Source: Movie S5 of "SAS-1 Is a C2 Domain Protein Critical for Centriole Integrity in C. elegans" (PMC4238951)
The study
The authors study sas-1, a locus found in a screen for parental-effect embryonic lethal mutations. They film early embryos from mutant worms to test what the gene does for centrioles and the first cell divisions. The allele t1476 is temperature-sensitive.

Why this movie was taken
It is part of a genetic test of how severe t1476 is. The allele was placed over eDf2, a deficiency that removes a large region of chromosome III where sas-1 had been located, so other genes in that region are also reduced to one copy. The movie shows a sas-1(t1476)/eDf2 mutant embryo; the related phenotype table is for 24°C. Label-free time-lapse DIC microscopy, single view, no fluorescent marker. According to the caption it runs from pronuclear migration through the first cell cycle. One frame every 5 s, 316 frames, printed clock 0:00:00 to 0:26:15 (h:min:s, from the start of the movie). Embryos are about 50 µm long; no scale bar.

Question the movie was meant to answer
How does the first cell cycle proceed when t1476 is combined with the deficiency, and does the embryo look like that of t1476 homozygotes or different?

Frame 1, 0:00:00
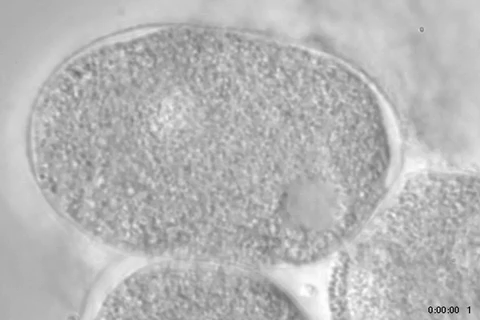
This is a one-cell C. elegans embryo in its eggshell, its cytoplasm packed with yolk granules and other organelles that exclude themselves from the nuclei and so make them visible in DIC. Normally the oocyte supplies a pronucleus and most of the cytoplasm but no centrioles, while the sperm brings a pronucleus and two centrioles. These recruit maternal pericentriolar material and become two centrosomes, whose microtubules help dynein draw the pronuclei together and then build a bipolar spindle that divides the cell unequally.

The genetics tests that supply. If the sperm's centrioles are sound and only new ones fail, the first spindle should be bipolar and trouble should begin in the next cycle; if the inherited centrioles are themselves faulty, the first spindle could already have one pole or none. Placing t1476 over a deficiency asks whether halving its dose worsens the outcome.

The embryo is now before mitosis: one pronucleus, roughly 7–8 µm across, is intact and already swollen, lying near the cortex toward one end. From its position it is probably paternal, if that end is posterior. A faint pale patch in the opposite half may be the other pronucleus out of focus. No aster is distinguishable, though DIC cannot show centrioles directly.

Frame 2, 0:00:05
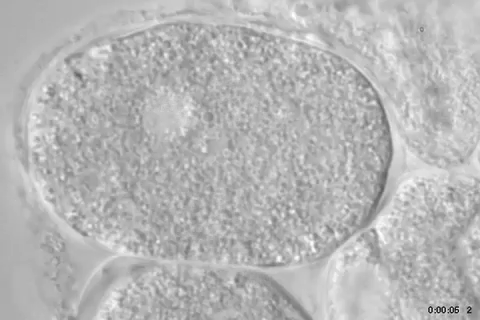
The embryo has probably not advanced in these 5 s. The intact pronucleus near the cortex drops out of view, but the focal plane has moved: the neighbouring embryos and the cell's own edge change at the same instant. Envelope breakdown is a poor explanation, because in C. elegans it normally follows pronuclear meeting, and a pronucleus this large would leave a granule-poor clearing rather than vanish into evenly packed yolk. Nor could it have migrated out of sight so quickly, since pronuclei move at micrometres per minute.

The new plane strengthens the earlier guess about a second pronucleus. The pale patch in the opposite half is now a clearer, roughly round zone 6–7 µm across, still grainy and soft-edged, as expected of a nucleus lying just above or below focus. If so, the two pronuclei sit far apart and at different depths and have not yet met. Centrosome number remains unknown.

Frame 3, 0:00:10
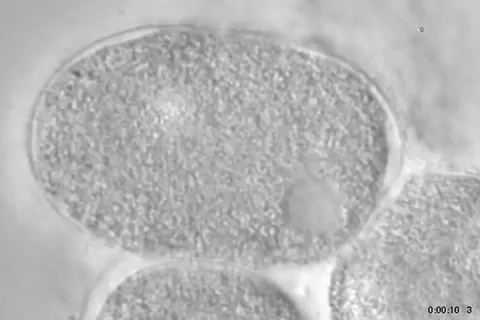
The pronucleus near the cortex is still intact and has not entered mitosis. It is back at the same end, still about 7–8 µm across, with a smooth, granule-free interior, so its envelope is keeping yolk out. No nucleus could disassemble and re-form within 10 s, so its brief absence was the focal plane passing out of it, as suspected.

The pale patch in the opposite half is smaller and fainter in this plane and still grainy. That fits a second pronucleus at another depth, but it could also be just a yolk-poor patch of cytoplasm. If it is a pronucleus, the two are still roughly 20–25 µm apart in projection, and migration has yet to bring them together.

A small, smoother patch borders the near pronucleus on the side facing the cell's interior. Centrosomes clear granules in this way, but the patch is too indistinct to identify or count them.

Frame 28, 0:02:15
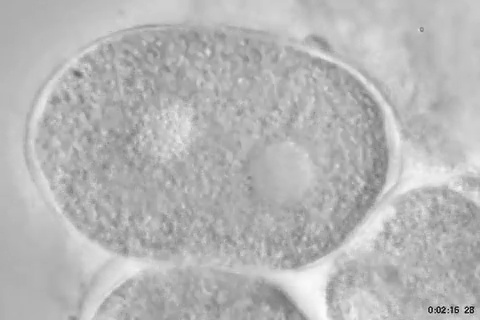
The pronuclei are now migrating, but sluggishly. The clear pronucleus leaves the cortex and heads inward, drifting about 2 µm in the first minute, then covering roughly 4–5 µm in the next and turning toward the opposite pale zone. That zone also moves inward by about 3 µm and becomes larger and better defined, so it is more likely a second pronucleus at another depth than yolk-poor cytoplasm. Their separation falls from about 24 to 16–17 µm.

In wild-type embryos both pronuclei first move slowly and then accelerate, as dynein on the maternal nucleus pulls along microtubules of the sperm asters [PMC5838244]. The slow start therefore does not show which parent either nucleus came from; its place near the cortex still favours a paternal one, if that end is posterior. Even in the faster minute the pair closes at only about 6 µm/min, against roughly 20 µm/min in this study's wild-type embryo.

Weak pulling by sperm asters would explain such slowness, and cytoplasmic flow may supply part of the motion. Neither tells one aster from two or none, so the centriole question stays open. The moving pronucleus stays smooth and intact, so mitosis has not begun.

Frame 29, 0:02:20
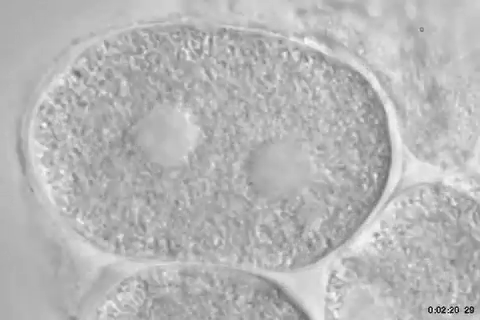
The embryo now clearly has two intact pronuclei. The pale zone opposite the migrating pronucleus resolves into a smooth, granule-free disc with a sharp edge against the yolk, so it is a nucleus and the yolk-poor-cytoplasm alternative can be dropped. It did not form in 5 s: the focal plane moved into it, while the other pronucleus became softer-edged.

Both are about 8–9 µm across, so both have decondensed and grown by importing material from the shared cytoplasm. Their similar size gives no clue to which is maternal. One nucleus of each kind would mean that the oocyte and sperm genomes are both present, so any later spindle defect need not reflect a missing pronucleus.

Their separation stays near 16 µm, as expected over so short an interval. Neither envelope has broken down, and no aster can be identified with confidence, so the number of centrosomes is still open.

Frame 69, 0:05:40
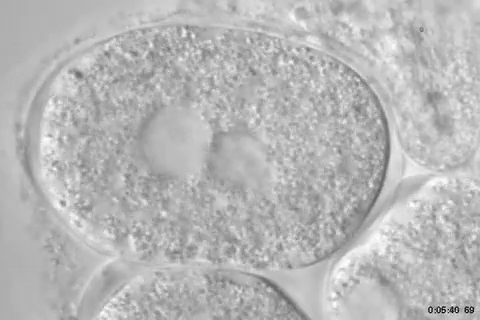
The pronuclei have nearly met, with envelopes still intact. Their centres close steadily from about 16 to 9–10 µm, and their outlines come together near mid-cell, though a difference in depth could hide a gap. The pronucleus that left the cortex covers most of this, about 5–6 µm inward, while its partner moves less than 2 µm. If the mover is paternal, this reverses the usual division of labour: in the study's wild-type embryo the maternal pronucleus travels about 20 µm and the paternal about 10 µm, although earlier maternal movement here may precede the movie.

The final approach runs at about 2 µm/min. Over the same distances the wild-type pair closes at more than 20 µm/min, and the slowest of three t1476 homozygotes filmed in the study at about 6 µm/min. The final acceleration that sperm asters normally give is therefore missing, which suggests weak or few astral microtubules, though DIC does not show them.

The nearly stationary pronucleus has grown to about 10 µm, probably through continued import in interphase or early prophase; its partner is softer-focused, so their size difference is unreliable. Wild-type embryos usually have two centrosomes flanking the junction at this stage. No such pair is identifiable here, but DIC cannot exclude one.

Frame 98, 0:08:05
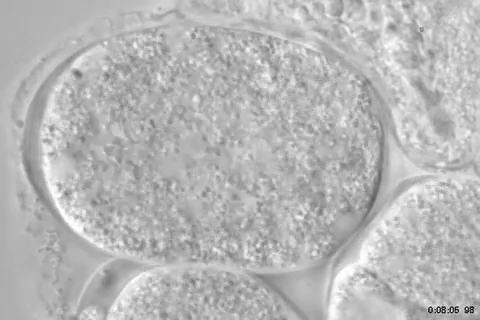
The embryo has probably entered mitosis, with both pronuclei losing their envelopes. Each is still a smooth disc about 9–10 µm across at 0:06:05, with a thin strip of yolk between them. They then draw slightly closer, and their edges blur. The pronucleus that left the cortex becomes grainy first, by about 0:06:50; its partner shrinks to an irregular remnant by 0:07:40.

This fits mitotic kinases dismantling pores and lamina, letting yolk invade the nuclear space. The focal plane also shifts, however, so neither the exact timing nor the apparent asynchrony is secure.

Only scattered, irregular pale patches now remain mid-cell. Wild-type embryos press the pronuclei together between two cleared poles before breakdown and soon form a granule-poor spindle there. No such bipolar figure is recognizable here, which would suit defective inherited centrosomes, but a young or out-of-focus spindle remains possible.

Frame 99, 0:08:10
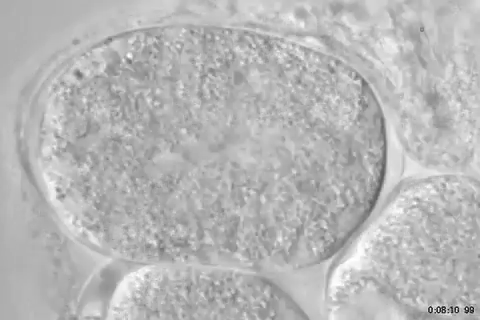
The embryo has probably not progressed measurably in these 5 s; it most likely remains in early mitosis. The focal plane has shifted again, since the neighbouring embryos and the cell's own margin change along with the cytoplasm, so the rearranged yolk is not evidence of sudden flow.

The new depth is still useful. It also lacks a smooth, sharp-edged pronucleus, which strengthens the case that both envelopes have broken down rather than the nuclei having slipped out of focus. What remains mid-cell is a ragged, yolk-poor region with small pale patches, probably the mixed contents of the former pronuclei, perhaps with microtubules that keep granules out.

No pair of cleared poles or spindle-shaped zone between them is recognizable at this depth either. That leans slightly further toward a missing or abnormal bipolar spindle, but two planes so close in time cannot exclude one that is still assembling or tilted, and DIC does not reveal how many centrosomes are present.

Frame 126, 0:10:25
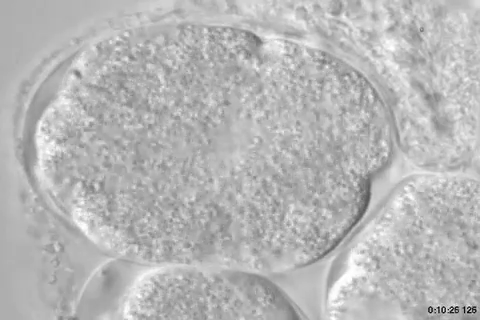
The embryo has probably left metaphase and begun a cortical contraction resembling cytokinesis, but without an organised division plane. Its surface is smooth until about 0:09:20. A shallow indentation then appears on one long side by 0:09:40–0:10:00, and a second near the adjacent end sharpens to roughly 2–3 µm by 0:10:25, while the opposite end draws away from the eggshell. Pseudocleavage is unlikely, since it normally precedes pronuclear meeting.

In wild type, anaphase asters and the central spindle focus RhoA-driven actomyosin into one equatorial ring. Here the two indentations lie about a quarter of the circumference apart rather than facing each other, so spatial cues are probably faulty while the mitotic clock runs on, 2–3 min after probable envelope breakdown.

Mid-cell, one ill-defined yolk-poor zone persists, with no paired poles, elongation or separating chromosome masses. This strengthens the case against a normal bipolar spindle, but a monopolar spindle and one lacking centrosomes both remain possible.

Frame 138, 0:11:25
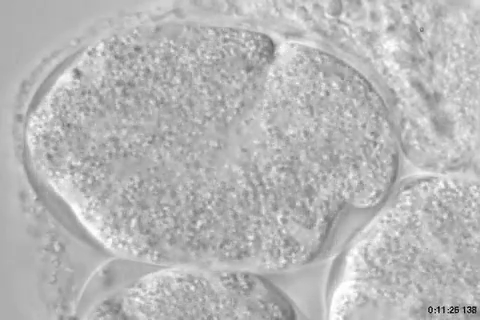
The embryo is contracting its cortex harder, but the two furrows behave differently and still do not form one ring. The indentation near the end moves about 5 µm along and into the cell, deepening to several micrometres, while the cortex beside it bulges into a rounded lobe. The long-side furrow sharpens but stays only about 2–3 µm deep. Actomyosin is probably squeezing cytoplasm elsewhere: the opposite end refills its gap with the eggshell as its lower flank pulls away.

The mid-cell yolk-poor zone has become an oblique strip reaching toward the long-side furrow, so "no elongation" in my last note no longer holds. Microtubules could exclude yolk there, or a furrow could be cutting in from another depth. Neither end shows a cleared pole, so the strip is not clear evidence of a bipolar spindle.

Weak or misplaced spindle cues remain likely, because cortical signals can trigger furrows without a normal spindle. Whether either furrow will complete is unknown.

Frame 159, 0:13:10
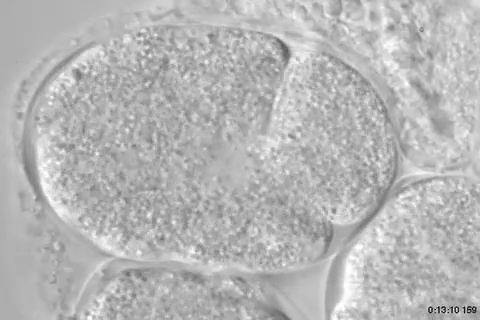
The embryo is now cutting with real force, and its two furrows begin to cooperate in pinching off a smaller compartment. The long-side furrow deepens from about 3 to 12 µm in under 2 min, ending as a clear membrane cleft. The other furrow changes mainly in position: it shifts roughly 3–4 µm away from the end as its neighbouring lobe broadens. The tips now lie about 13 µm apart across uncut cytoplasm, so "not one ring" looks weaker; they may belong to one tilted, lopsided ring. The cleft also advances roughly along the oblique strip, making a furrow a better explanation for much of it than spindle elongation.

Actomyosin contraction is therefore robust, and the defect probably lies in its placement. The one yolk-poor zone, about 6 µm across, sits beside the cleft on the larger side, with no matching zone in the smaller. That suggests chromosomes were not separated to both sides, though DIC does not show chromatin and the zone lacks a nuclear edge. Cytokinesis is not complete.

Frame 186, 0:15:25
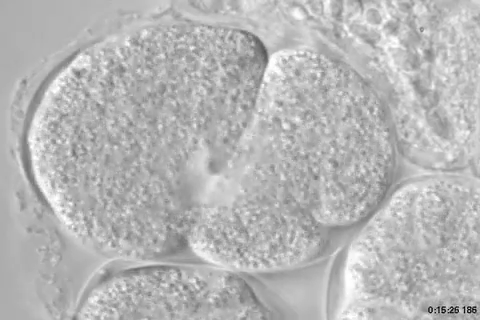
The embryo is abandoning one division plane and trying another. The furrow near the end first cuts inward by several micrometres, bringing its tip nearer the long-side cleft. By 0:15:25 it has shrunk to a short notch, so the small compartment stays open to the rest, at least in this plane. Meanwhile the long-side cleft advances about 9 µm, and a new furrow, faint at 0:15:00, deepens on the opposite long side, leaving roughly 11 µm uncut between them. My reading that the first two furrows would pinch off a compartment now looks wrong.

The yolk-poor zone brightens and is indented by the cleft tip, so it no longer belongs clearly to one side. Its margin has a few streaks around 0:15:00, which folding at the cleft tip could produce. They are faint and brief beside the long rays that converge on a focus in two of the study's t1476 homozygotes during mitosis, so they are poor evidence for an aster. No second pole, separating chromosomes or re-formed nucleus is visible. Contractility remains strong while its spatial cue stays unstable.

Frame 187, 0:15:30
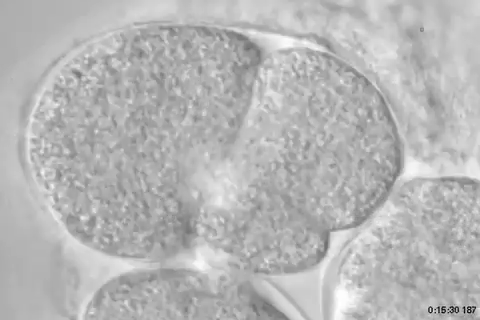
The embryo has probably not progressed measurably in these 5 s. The focal plane has moved again, since the eggshell, cell margin and neighbouring embryos all change together, so the refilled gap at the end opposite the notch is not a sudden cortical relaxation.

The new depth shows that the contraction is three-dimensional. The long-side cleft and the indentation facing it are both still present, so they probably belong to furrows that extend through depth rather than isolated dimples. The cleft's tip is less distinct and seems to stop a few micrometres short of its previous position, perhaps because ingression is uneven around the cell. The third furrow remains only a notch, which supports its retreat.

A single yolk-poor zone, roughly 6–7 µm across, still lies between the main furrows, without a recognizable partner. Its rayed margin is not evident here, so the single-aster suggestion gains no support. Neither completed cytokinesis nor a re-formed nucleus is visible.

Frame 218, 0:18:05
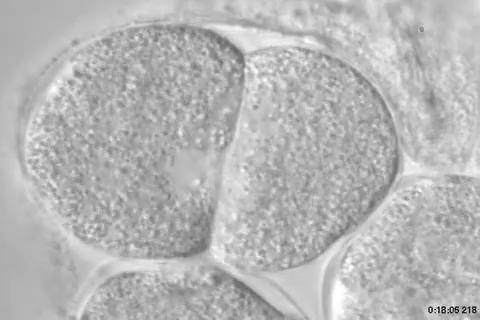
The embryo's two main furrows close on each other, at least in this plane, and a nucleus is being rebuilt beside the cut. The abandoned notch smooths away by about 0:16:50, while the main furrows converge and their membranes form an apparently continuous boundary by 0:17:15–0:17:40, which then straightens. Actomyosin has therefore settled on one plane, leaving unequal compartments about 27 and 21 µm long. A gap at another depth cannot be excluded.

The boundary passes through the yolk-poor zone, which splits into two pale lobes facing each other across it from about 0:16:30. In the larger compartment, the lobe becomes a smooth disc 5–6 µm across from about 0:17:15, probably a nuclear envelope re-forming around chromosomes at mitotic exit. The lobe in the smaller compartment flattens to a pale strip along the membrane by 0:18:05, with no recognizable nuclear edge; it could be spindle remnant or nuclear material.

A spindle that never separated the chromosomes would leave them in one mass beside or under the furrow, as seen here. A partner nucleus at another depth remains possible.

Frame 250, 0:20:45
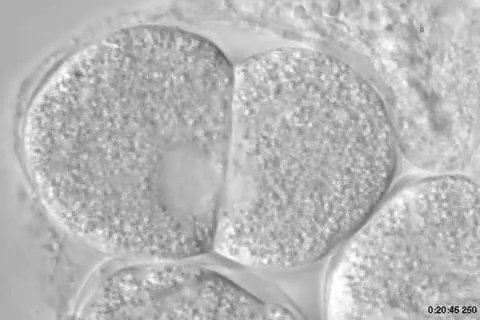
The larger compartment is now in interphase, growing its re-formed nucleus while the division boundary holds. The nucleus widens from 5–6 µm to about 8 by 9–10 µm, and its granule-free interior sharpens against the yolk, which fits a sealed envelope importing protein as chromatin decondenses. Its size alone cannot show that it holds every chromosome, because nuclei also scale with their cytoplasm.

The smaller compartment still lacks a convincing nucleus. Its pale strip bulges into a soft-edged patch opposite the nucleus around 0:19:50–0:20:20, then flattens again without acquiring a rim. It could be yolk-poor spindle remnant, a small or out-of-focus nucleus, or part of the same nucleus reaching across the boundary, so one-sided chromosome inheritance is not settled.

The nucleus stays beside the boundary. In wild-type two-cell embryos, centrosomes help centre nuclei, so too few or weak asters could explain this, but it has had under 4 min to move.

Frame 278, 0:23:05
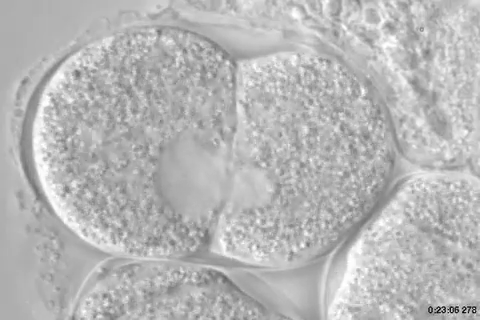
The embryo remains in interphase with its boundary in place, and the smaller compartment now holds nuclear-looking material too. Its soft patch persists from about 0:21:10, gradually rounding into a smooth zone about 6 µm across with a distinct edge against the yolk, which makes spindle remnant less likely. It may be a second nucleus or a lobe of the first.

The larger compartment's nucleus keeps importing and swells to about 10 by 12 µm. Both bodies press against opposite faces of the boundary, which is faint between them, as expected if one nucleus is pinched there. Two nuclei with unequal chromosome shares would look similar. Wild-type anaphase carries chromosome sets well apart, so either way the furrow here probably came down on a mass that was barely separated.

Neither body centres, and no aster pair is recognizable, consistent with weak or missing centrosomes. The larger compartment's outer end withdraws about 1 µm from the eggshell late on, perhaps through cortical contraction.

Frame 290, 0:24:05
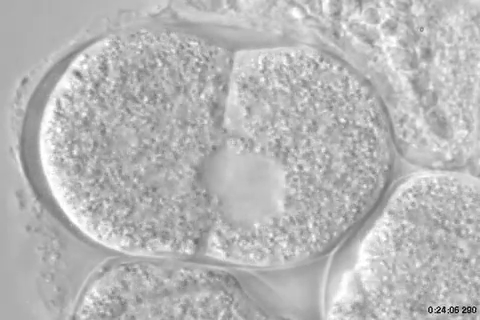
The embryo is squeezing nuclear material from the larger compartment through an opening into the smaller one, so cytokinesis is not complete. From about 0:23:15 the larger lobe shrinks as the smaller one swells. By 0:23:55 they form one rounded, yolk-free body about 10–12 µm across, mostly on the smaller side, with its trailing edge displaced about 6 µm. No membrane is recognizable across it, though the boundary persists on either side of it.

This was probably one nucleus constricted at the furrow, although fusion of two nuclei remains possible.

Cortical pressure probably drives the transfer. The larger compartment's outer end withdraws about another 1 µm and the boundary shifts slightly toward it, as expected if cytoplasm flows through the gap; microtubule pulling could contribute. A single undivided nucleus strengthens the case for failed chromosome segregation, but does not distinguish a monopolar spindle from one lacking centrosomes.

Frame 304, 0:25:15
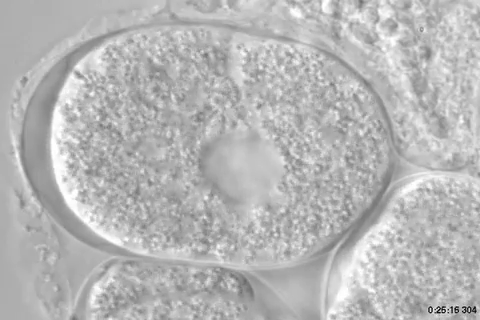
The embryo is reversing cytokinesis and becoming one cell again around a single nucleus. The partial boundary retracts from the nucleus outward: its upper segment shortens by 0:24:40, its lower one fades by about 0:25:05, and the surface notches smooth out. Only a short, pale wedge remains at the upper cortex. Focus drifts slightly, but this ordered shortening together with surface smoothing makes furrow regression likelier than a change of depth.

Ingression without lasting closure fits a furrow lacking a proper central spindle and midbody to anchor its membranes, although those structures are not visible here.

The nucleus rounds to about 10–11 µm and shifts roughly 2 µm toward the cell's middle, but advances no further into the former smaller side. The opposite outer end still withdraws by 1–1.5 µm, so cortical pressure alone now explains the earlier transfer less well; a widening opening probably helped.

A single cell with one nucleus strongly supports failed first division, consistent with inherited centrosomes being defective. Monopolar and acentrosomal spindles remain indistinguishable.

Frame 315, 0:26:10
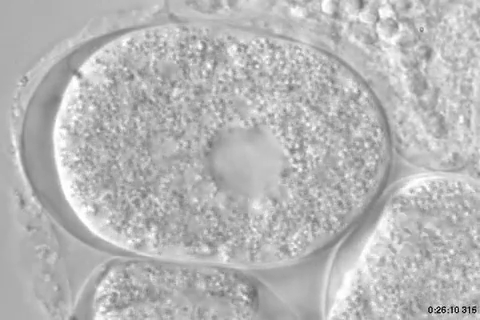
The embryo has almost finished undoing its division: one cell now holds one large interphase nucleus. The last wedge of the boundary at the cortex shrinks and becomes hard to tell from yolk by about 0:25:40–0:26:10, leaving a nearly smooth surface and continuous cytoplasm where the furrow had been, at least in this plane. The nucleus stays about 10 µm across, free of yolk and off-centre. Its scalloped rim could come from crowding yolk or a changing envelope, but nothing shows renewed mitosis. A small dark body at the withdrawn end's cortex, present since the start of the movie, now lies at the cell's edge, with a thin strand crossing the gap to the eggshell. It may be a polar body or a membrane attachment, but it is not a new furrow.

The embryo thus cycled through mitosis and contracted strongly, yet segregation and cytokinesis failed, probably leaving one polyploid nucleus. Failure in the first division fits defective sperm-derived centrioles better than failure of duplication alone. DIC cannot tell a monopolar from an acentrosomal spindle, and eDf2 also halves other genes.

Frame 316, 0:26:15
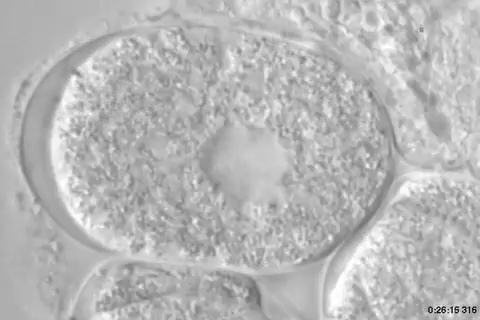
The embryo has probably not changed in these last 5 s. It is still one cell with one large interphase nucleus, and the neighbouring embryos change along with its yolk, so this is another shift of focal plane.

The new depth adds two things. A short seam, roughly 4–5 µm long, runs inward from the cortex where the last wedge of the boundary had been, probably leftover furrow membrane, so regression is uneven through depth. The seam stops well short of the nucleus, and the cytoplasm is continuous below it. The nucleus, about 11–12 µm across with an angular, yolk-indented rim, remains unpartnered at this depth too, strengthening the case for a single, probably polyploid nucleus. No aster pair or new mitosis is recognizable.

The movie ends with a failed first division, consistent with defective sperm-derived centrioles. That failure alone does not set this embryo apart: in at least two of the study's three t1476 homozygote movies the first furrow also regresses and the nuclei share one cell. What differs is the slower pronuclear approach and the lack of a prominent aster or large clear zone in mitosis, which points to a more severe centrosome defect, on the evidence of one embryo.

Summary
Normally the sperm's two centrioles build two centrosomes, which organise a bipolar spindle. That spindle separates the chromosomes and positions the actomyosin furrow. In this embryo the two ends of that process come apart. Two intact pronuclei, first about 24 µm apart, approach to 9–10 µm by 0:05:40, ending at only about 2 µm/min. Their envelopes probably break down around 0:06:50–0:08:05, and no recognizable bipolar spindle or convincing aster follows. The cortex nevertheless contracts strongly: misplaced furrows appear from 0:09:40, one retreats by 0:15:25, and two others seem to join at 0:17:15–0:17:40. A nucleus re-forms beside the boundary from 0:17:15 and grows, with a pale lobe facing it across the membrane. From 0:23:15 its contents shift through the boundary into the smaller compartment, so the cut was never complete. The furrow then regresses, leaving one cell with a single large nucleus and a short seam of probable furrow membrane at 0:26:15. The embryo thus entered and left mitosis without lasting division.

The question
The first cycle of t1476/eDf2 clearly fails: there is no recognizable spindle, furrowing is unstable (0:13:10–0:15:25), and the apparent two-cell state (0:20:45) collapses into one cell with one nucleus (0:24:05–0:26:15). Compared with the study's three t1476 homozygote movies, it is partly alike and partly worse. In at least two of the homozygotes the first furrow also regresses and nuclei share one cell, so that failure belongs to t1476 itself. But the homozygotes close their pronuclei over the last 17 to 11 µm at about 6 to 36 µm/min (wild type about 24), against 2 µm/min here, and they show prominent rays or a large cleared zone in mitosis that this embryo lacks. It looks more like the strong sas-1(RNAi) embryo, whose pronuclei also approach slowly and whose two misplaced furrows and nucleus beside the boundary are similar. This suggests t1476 keeps some function that is reduced further over the deficiency. Later work agrees: t1476 is a reduction-of-function allele, and sperm-derived centriole foci are undetectable at pronuclear meeting in a sas-1 null but not in t1476 alone [PMC12599939]. It remains one embryo, eDf2 halves other genes too, and DIC cannot count centrioles or tell a monopolar from an acentrosomal spindle.

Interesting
1. The pronucleus near the cortex, probably paternal, does most of the travelling after the movie starts. In the study's wild type the maternal one covers about 20 µm and the paternal about 10 µm, speeding up as sperm asters pull on the maternal nucleus. A missing pull could explain the slow, reversed pattern; confidence is moderate for the slowness and low for parental origin. Test: mark paternal chromatin by mating, with tubulin and PAR-2 reporters.

2. Indentations begin about 2–3 min after probable envelope breakdown, close to the 3 min seen in wild type, whereas one t1476 homozygote (Movie S2) waits about 6 min for its main furrow. Yet a distinct nucleus reappears here only about 9–10 min after breakdown, against about 6 min in wild type. Cortical contraction may therefore run ahead of nuclear exit, or the re-forming nucleus may be hidden earlier; confidence is low because the times are read from DIC. Test: film histone and myosin reporters, with and without MDF-1 depletion.

3. Two furrows form in the wrong places, and the nucleus later moves through the opening before regression. Loss of centrosomal AIR-1 activity is one possible cause, since depleting AIR-1 also gives ectopic furrows [PMC9799973], and trapped chromatin or a missing midbody could prevent closure. I am fairly confident of the movement, not its cause. Test: film membrane, histone and central-spindle markers in 3D, and measure DNA content.

